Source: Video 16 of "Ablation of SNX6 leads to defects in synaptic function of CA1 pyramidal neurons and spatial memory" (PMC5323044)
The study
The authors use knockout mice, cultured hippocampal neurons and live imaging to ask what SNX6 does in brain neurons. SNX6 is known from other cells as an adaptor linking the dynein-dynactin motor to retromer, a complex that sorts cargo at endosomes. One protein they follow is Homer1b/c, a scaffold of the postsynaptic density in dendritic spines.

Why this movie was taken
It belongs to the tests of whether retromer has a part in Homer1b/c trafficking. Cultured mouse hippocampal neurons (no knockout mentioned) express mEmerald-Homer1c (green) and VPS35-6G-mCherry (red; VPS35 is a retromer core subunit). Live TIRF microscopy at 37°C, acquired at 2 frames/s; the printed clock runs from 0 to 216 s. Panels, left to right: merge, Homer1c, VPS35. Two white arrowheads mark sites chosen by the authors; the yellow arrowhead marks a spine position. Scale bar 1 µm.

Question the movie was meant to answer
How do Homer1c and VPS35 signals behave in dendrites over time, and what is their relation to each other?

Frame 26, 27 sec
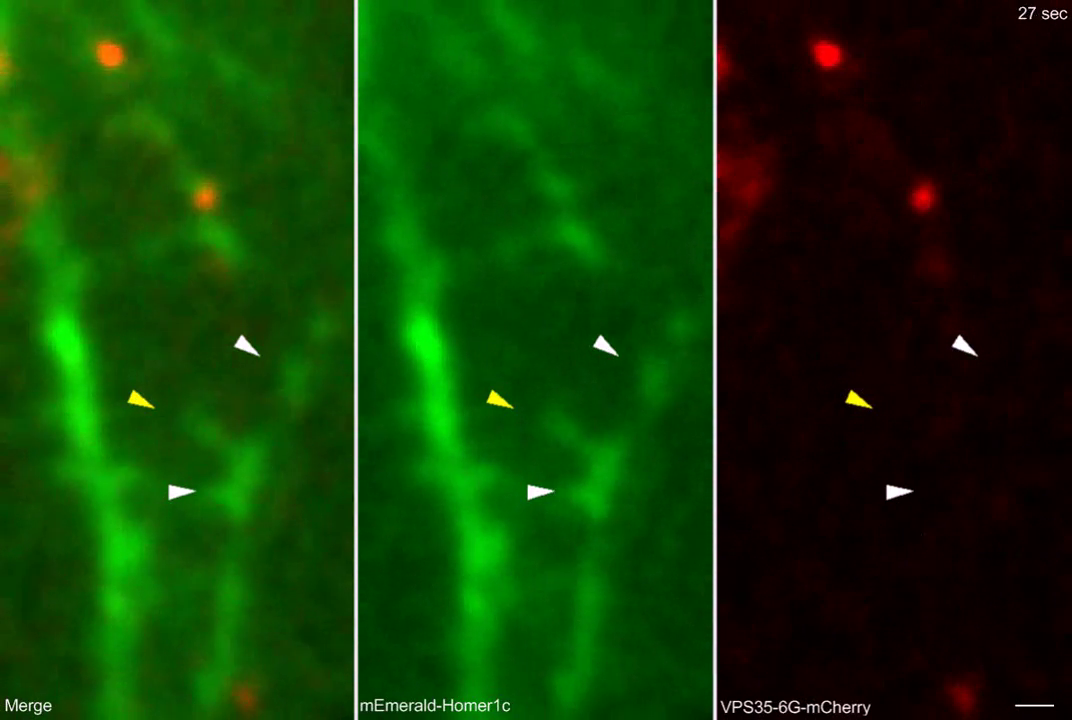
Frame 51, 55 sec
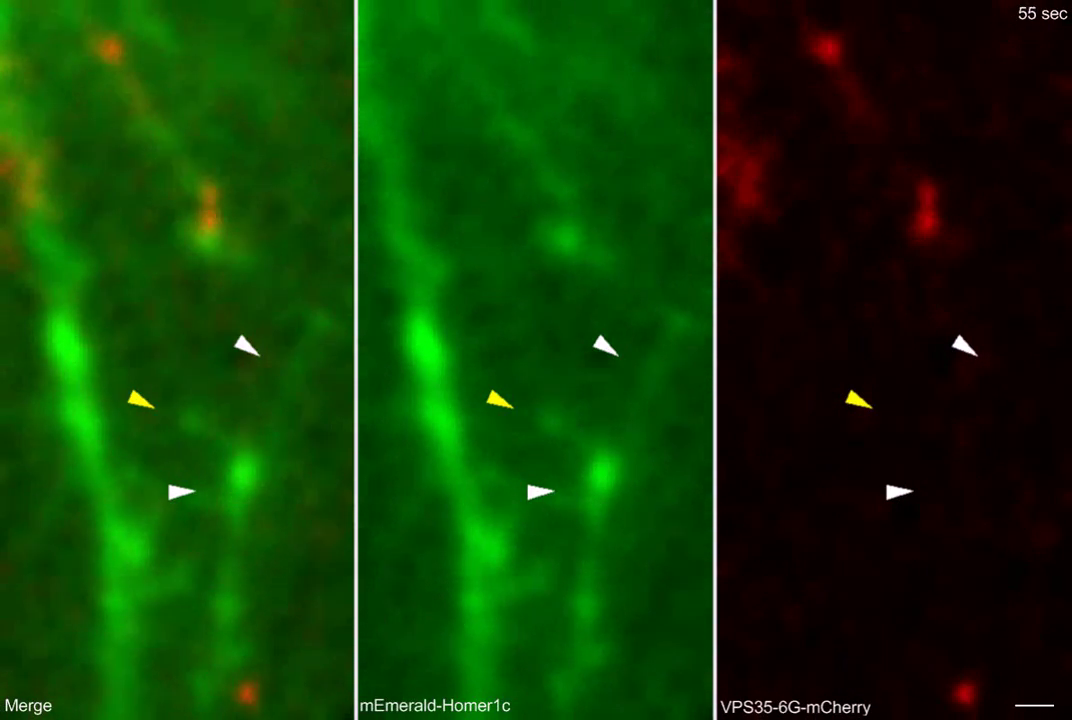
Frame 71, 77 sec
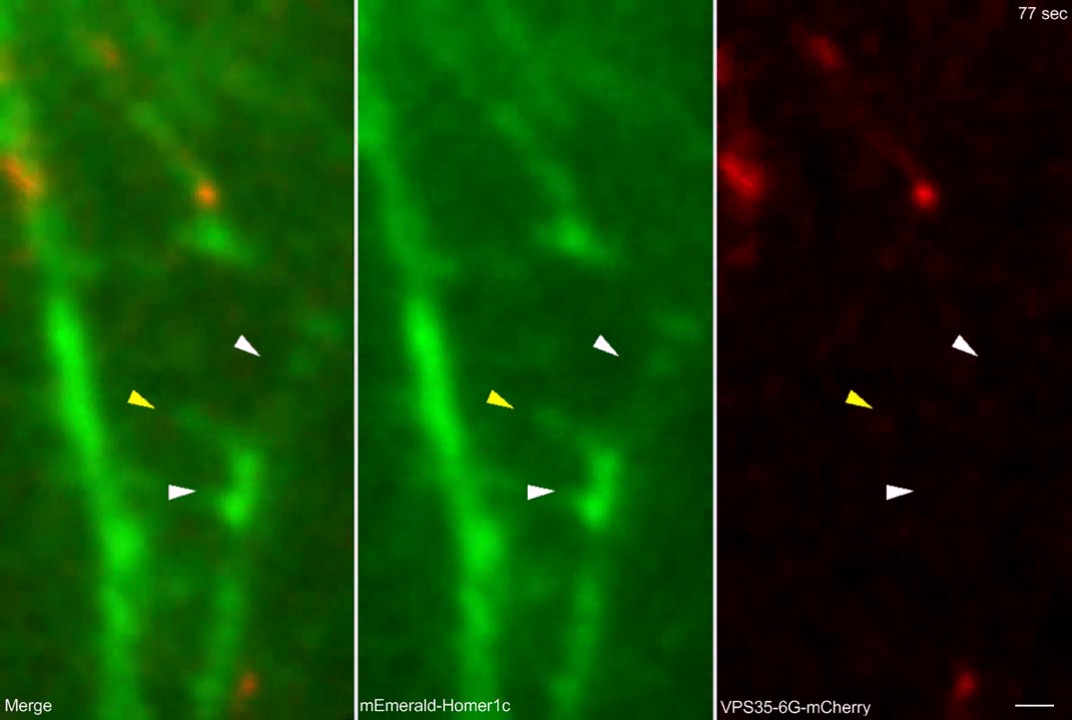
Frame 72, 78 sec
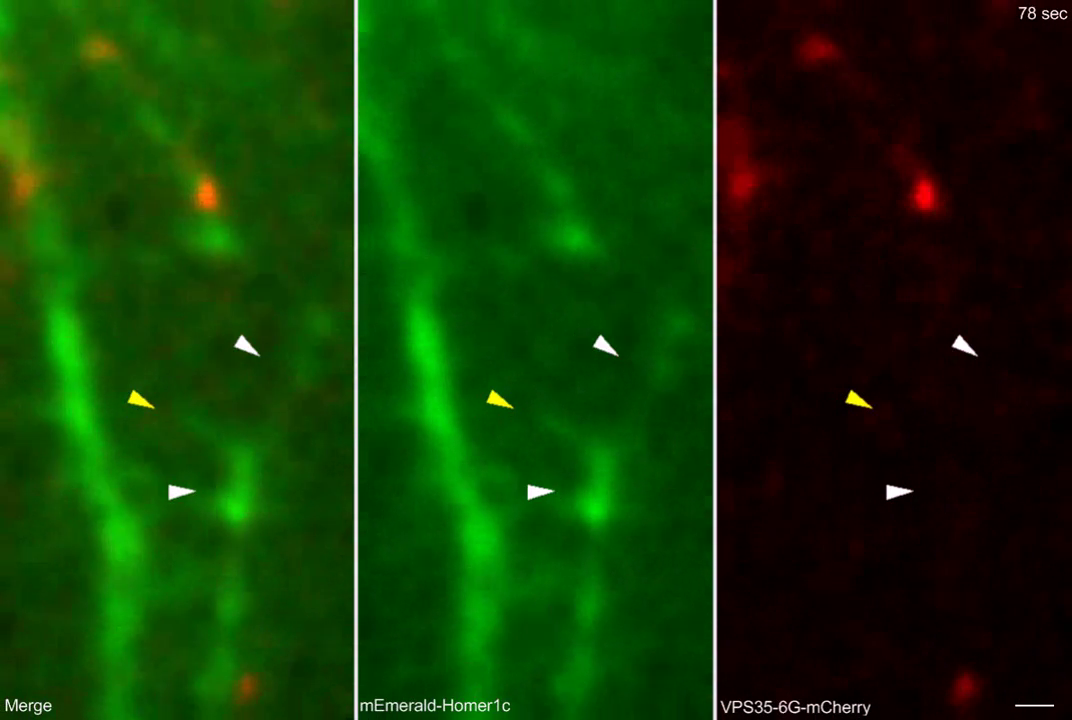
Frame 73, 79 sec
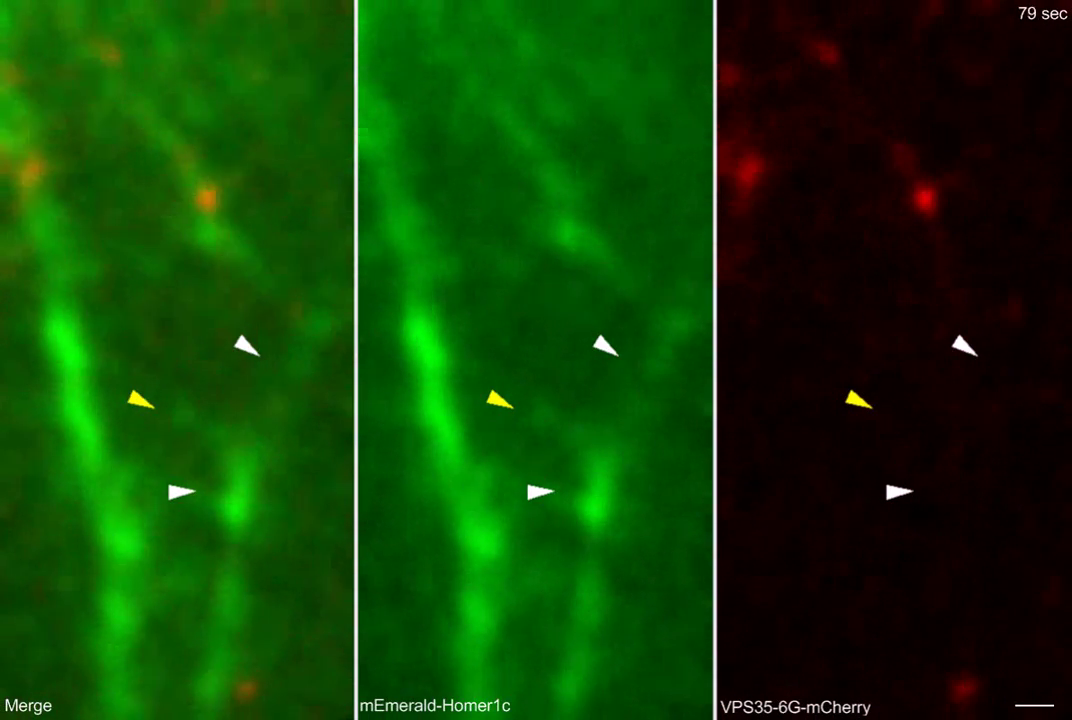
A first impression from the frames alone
A Homer1c cluster runs about 2.5 µm into the fork with no detectable VPS35, and the fork brightens as it arrives. Seen: the Homer1c spot shuttles within about 1 µm. At 37-43 s it stretches along the arm and moves to the fork, reaching about 0.7 µm/s by my earlier notes. The fork becomes a compact bright cluster and only weak patches remain in the arm, while VPS35 stays at background along the path. Inference: a cytosolic scaffold moving directionally as a packet suggests motor-driven transport on a carrier that lacks visible retromer. This is the most direct evidence in the movie on the question it was made to answer.

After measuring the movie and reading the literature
Homer1c cluster moves without visible retromer, as published
In one live-imaged mouse neuron, one small cluster of the synapse scaffold Homer1c slides about 2.5-3 µm along a thin branch to the base of a spine in about 7 seconds with no visible retromer signal, an event the authors themselves arrowed and published.

First, what cannot be tested: this movie holds one event in one neuron, with no volume, SNX6, endosome or motor label and no inhibitor. It cannot show how Homer1c moved or that retromer is dispensable.

The observation itself is real. A Homer1c spot in the upper arm of a thin forked dendrite shuttles within about 0.9 µm for some 35 s. At frames 34-41 it stretches, moves to the fork beside the lower arrowhead and stays. The kymograph shows one continuous trace, covering 2.4-3 µm at about 0.4 µm/s, fastest step about 0.8 µm/s. The fork gains 42.9±8.3 thousand display units and the arm loses 38.0±5.7; a joint change of that kind occurs in 0 of 133 other windows, although the fork step alone barely exceeds the largest null step. Drift and splicing are excluded.

VPS35 does not travel with it within the detection limit. The moving window reads 8.6 against 11.2±2.4 at shifted sites. An added spot of peak 15 would show; one of 5-10 would not. Against this, the fork is redder than its controls in frames 41-45. It had a similar excess before arrival, as did the main dendrite, so I infer diffuse signal or bleed-through, but cannot exclude weak VPS35 there.

Motor transport on a membrane carrier is inference. In support, the paper's SNX6/Homer1c puncta average 0.416 µm/s, and in Video 13 a moving Homer1c packet has no EGFP excess (mean z -0.5 over 110 frames, Homer1c z 22), though that is another neuron. Against, the spot looks larger than most motile puncta and shuttles first. The sister movie, Video 15, shows only the converse: VPS35 moving past static Homer1c.

The source paper reports this event. The Video 16 legend calls it a Homer1c-positive, VPS35-negative structure with arrowed initial and pausal sites. Fig 10J shows before and after stills and later staining without endogenous VPS35 at the stop. Fig 10-figure supplement 2 gives low Homer1b/c-VPS35 overlap, about 10-12, and Homer1b/c-SNX6 overlap unchanged by VPS35 knockdown. The legend also says part entered the spine; I find a falling spine signal with a small transient rise at frames 131-170, hence no net gain.

Verdict: observation confirmed, carrier and motor untested, already published. My addition is a speed and a detection limit for one event. Interest is low.

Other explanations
1. Moving swelling or change of TIRF depth carrying cytosolic Homer1c (about 16%). For: stretched packet, thin process, no volume marker here. Against: continuous trace, matched arm loss and fork gain, lasting compact brightening; Video 13 is EGFP-negative but is another neuron.
2. Non-vesicular Homer1c aggregate, or actin-based or diffusive movement (about 10%). For: cytosolic, over-expressed scaffold; fairly large spot; shuttling first. Against: one-way 2.4-3 µm in about 7 s, within the published velocities.
3. Two unrelated events, arm fading and fork brightening (about 2%). For: the fork step alone is only just beyond the largest null step. Against: joint change in 0 of 133 null windows, and the trace joins them.
4. Retromer present below detection. Not excluded below a peak of about 10-15 on the 255 scale. Endogenous VPS35 stained after imaging is absent at the stop site, but that is after the run.
5. Drift, splice or display artefact: rejected.

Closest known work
PMC5323044 (opened; text and figures): the same event and the same conclusion. Left as new: only a speed, a moving-window VPS35 limit and a transfer estimate. PMC4628247 (opened, word search only, no match for Homer or live imaging): VPS35 loss impairs AMPA receptors and spine maturation. PMC6873588 (opened, word search, only reference-list hits; otherwise abstract): PSD-95 transported to dendrites by KIF5 - another scaffold and motor. PMC2714578 (abstract only, not opened): retromer SNX5/SNX6 binds p150glued in endosome-to-TGN transport.

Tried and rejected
Drift, bleaching, saturation and splicing. VPS35 arriving at the fork: above shifted sites in frames 41-45, but a like excess precedes arrival. Plain argmax tracking failed late in the run because the fork shoulder dominates; replaced by subtracting the later profile. Video 14 kymograph line crossed arrowheads and was unusable. The peak search for the bottom VPS35 punctum in a check hit a printed mark and was ignored. The first injection run ran out of memory; repeated in a check.

